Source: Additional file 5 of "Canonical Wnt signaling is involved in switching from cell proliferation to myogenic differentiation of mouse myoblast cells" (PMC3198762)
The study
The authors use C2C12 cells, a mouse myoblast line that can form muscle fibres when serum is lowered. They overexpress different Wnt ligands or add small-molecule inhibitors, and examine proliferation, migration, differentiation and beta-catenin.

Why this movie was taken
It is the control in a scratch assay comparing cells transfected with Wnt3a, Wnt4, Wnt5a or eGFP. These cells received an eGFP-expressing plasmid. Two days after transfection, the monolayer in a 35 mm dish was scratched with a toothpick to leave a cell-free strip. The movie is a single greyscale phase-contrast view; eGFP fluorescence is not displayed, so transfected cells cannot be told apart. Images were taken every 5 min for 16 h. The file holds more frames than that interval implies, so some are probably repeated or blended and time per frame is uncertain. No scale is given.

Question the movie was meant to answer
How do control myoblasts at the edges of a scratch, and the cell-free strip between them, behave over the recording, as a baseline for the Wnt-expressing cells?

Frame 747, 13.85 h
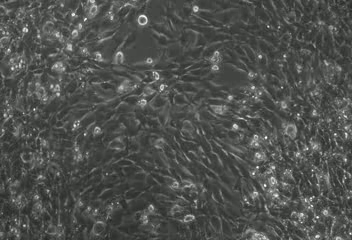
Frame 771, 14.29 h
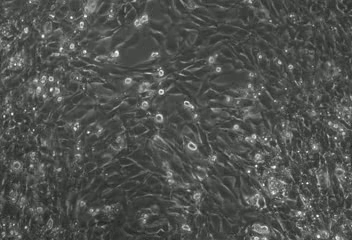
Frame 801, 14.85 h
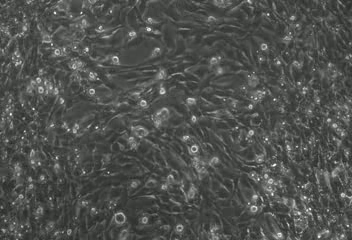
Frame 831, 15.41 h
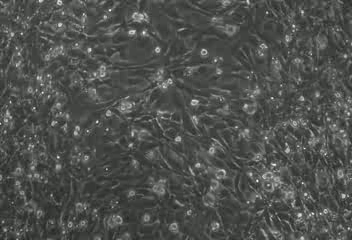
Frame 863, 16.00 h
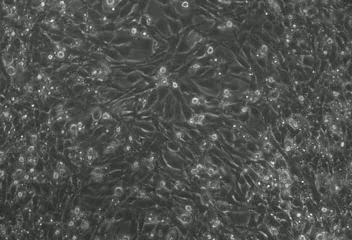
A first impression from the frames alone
A star-shaped array of myoblasts forms around a cluster of small bright cells near the original meeting point. Seen: from about 15.4 h slender processes converge on a few small bright bodies, and by 16 h they radiate below, to the left and partly above. Bright bodies occupy nearly the same part of the bridge from about 12.7 h, close to where opposing tips met near 9.9 h. Known: elongated cells, including C2C12, behave as orientationally ordered layers, and aster-like defects can concentrate stress and cells. Inference: collision of two differently oriented fronts may leave a persistent orientation defect that later becomes a contractile focus. The notes mention traction toward the tip but not its link to the collision site or a defect. Compression may have hidden the array earlier, and the bright bodies may simply be dying cells to which neighbours cling.

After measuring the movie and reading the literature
Half-star of muscle cells at closed scratch
Near the end of the control movie thin cell processes fan out once from a small clump of bright rounded bodies in the healed scratch; the fan is half a star, does not look like a lasting trace of the first meeting of the edges, and follows the move of one bright body into the bridge of cells, but what causes it is unknown.

C2C12 myoblasts closed a scratch, and the first reader saw a late star of processes around small bright bodies. One such pattern is there. From about frame 841 to the end, fine processes run from below, left and right to bodies near x=164, y=82. The fan below scores 0.77, above all 17 earlier windows at that site, but fans this strong occur elsewhere in all four movies.

It is half a star. Winding is +1/2 at three of four radii and -1/2 at the largest; +1 appears in 0 of 108 nearby measurements, though synthetic asters of good contrast are recovered.

A defect surviving from the collision is not supported. First contact was about 10 px away, and the wider rings briefly wound by +1 in frames 565-583, with single-radius returns later. But in 11 of 11 windows from 625 to 843 the sector below was not radial, and the final orientation map barely resembles those before frame 785. Mild earlier radial order fits the horizontal bridge. Whether the same cells are involved is untested, as tracking does not close.

What precedes the fan is visible. A smooth patch forms below the bodies; then the lower body rises 8 px between frames 823 and 847, a move matched or exceeded by 4 of 80 tracked bodies, itself included. The lower rim moves only 2 px. The patch then becomes lined.

The tempting cause is traction by that body. The tests that could be run do not establish it. Ring flow shows no inward convergence, while the method detects an imposed 0.67 px. Of six nearby tracked bodies, one moves clearly inward and three outward. Across all movies only 1 of 74 moving bodies, this one, has a strong trailing fan. Clinging to bright bodies fails as a rule too: 313 detections look like random points. I keep traction at about 35% for this event only, with chance realignment close behind. That the bodies are dying, attached or pulling is inference.

Wnt5a shows a branched star during closure, centred on spread cells, so bright bodies are not needed.

The paper counts migrated cells over 9 h, and its only scratch figure ends before this event. The nearest opened paper describes stationary +1/2 defects gathering C2C12 cells (PMC10019763). What is left is one late half-star of unknown cause in a compressed movie: low interest. Uncompressed imaging past 16 h with actin and death reporters, and cutting the processes, would decide.

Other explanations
1) Chance: cells and thin sheets realigning locally with no causal role for the bodies, about 30%. FOR: fans above 0.7 occur in all four movies; no association of moving bodies with fans; one event chosen by eye. AGAINST: the fan is the strongest in its final field and follows the body's move.
2) Neighbours cling to or engulf a dying cell, about 20%, compatible with traction. FOR: the bodies are bright, blebby and last over 2 h; C2C12 cells engulf dead cells. AGAINST as a rule: 313 bright-body detections in the last 2.2 h are no more radially surrounded than random points (-0.012 vs 0.001; 0.3% vs 0.4% above 0.4); the other movies show the same, 633 detections with none above 0.4. Death itself is untested.
3) Lasting orientation defect from the collision, about 10%. FOR: first contact lies roughly 10 px away (by eye); winding is +1 at R18-30 in 565-583, and at single radii in 585, 645 and 785 windows; the fan below scored 0.52-0.56 (95th-97th percentile) in 525-583; before the last hour the site is weakly radial (mean z 1.3, 98th percentile). AGAINST: winding at most radii is 0 or negative in between, and the sector due south is 0 or negative in 11 of 11 windows from 625 to 843; the final map correlates only 0.06-0.25 with maps from 505 to 783. Cell identity is untested: flow tracking fails to close by 12-16 px.
4) Compression hid an older fan, about 5%. Sharpness dips every ~9 kept frames, but sharp frames 813-827 show a smooth patch.

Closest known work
Nearest opened: PMC10019763 (passages). C2C12 layers are contractile active nematics; some +1/2 defects stay still and cells accumulate at the head. Same: C2C12, a +1/2 comet-type pattern. Differs: confluent, no scratch, leads to bilayering; here no inflow was measured. Left as new: only a single late half-star at bright bodies in a closing scratch, with cause unknown.
PMC13594122 (passages): primary myoblasts, stable stressed defects with more fusion; no scratch.
PMC10112887 (passages): model of extrusion at +/-1/2 defects, citing epithelial data; not myoblasts.
PMC10684882 (passages): C2C12 engulf dead cells; no radial array described in the passages read.
PMC10372565 (abstract opening only): fibroblasts on ridges imposing +1 and -1 defects.
PMC11925399 (abstract opening only): aster defects focus strain in Hydra.
Nine searches of titles and abstracts found no star at a scratch collision site in myoblasts; a limited test.

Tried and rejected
Full +1 aster: not found (0 of 108 measurements), though a faint one could be missed. Continuous defect since the collision: not supported. Inflow to the focus: not found; positive control now passed. Radial neighbours around bright bodies: not found. Fans trailing moving bodies: not found beyond the focus (1 of 74). Backtracking cells to the collision: errors too large. A first body test used rings from 6 px, biased by halos, and was redone at 12-24 px. A check returned nothing and was rerun in parts. Corrected from my first version: the Wnt5a site is not the strongest; winding at R30 in the last window is -0.5; the traction probability is lowered from 60% to 35%.

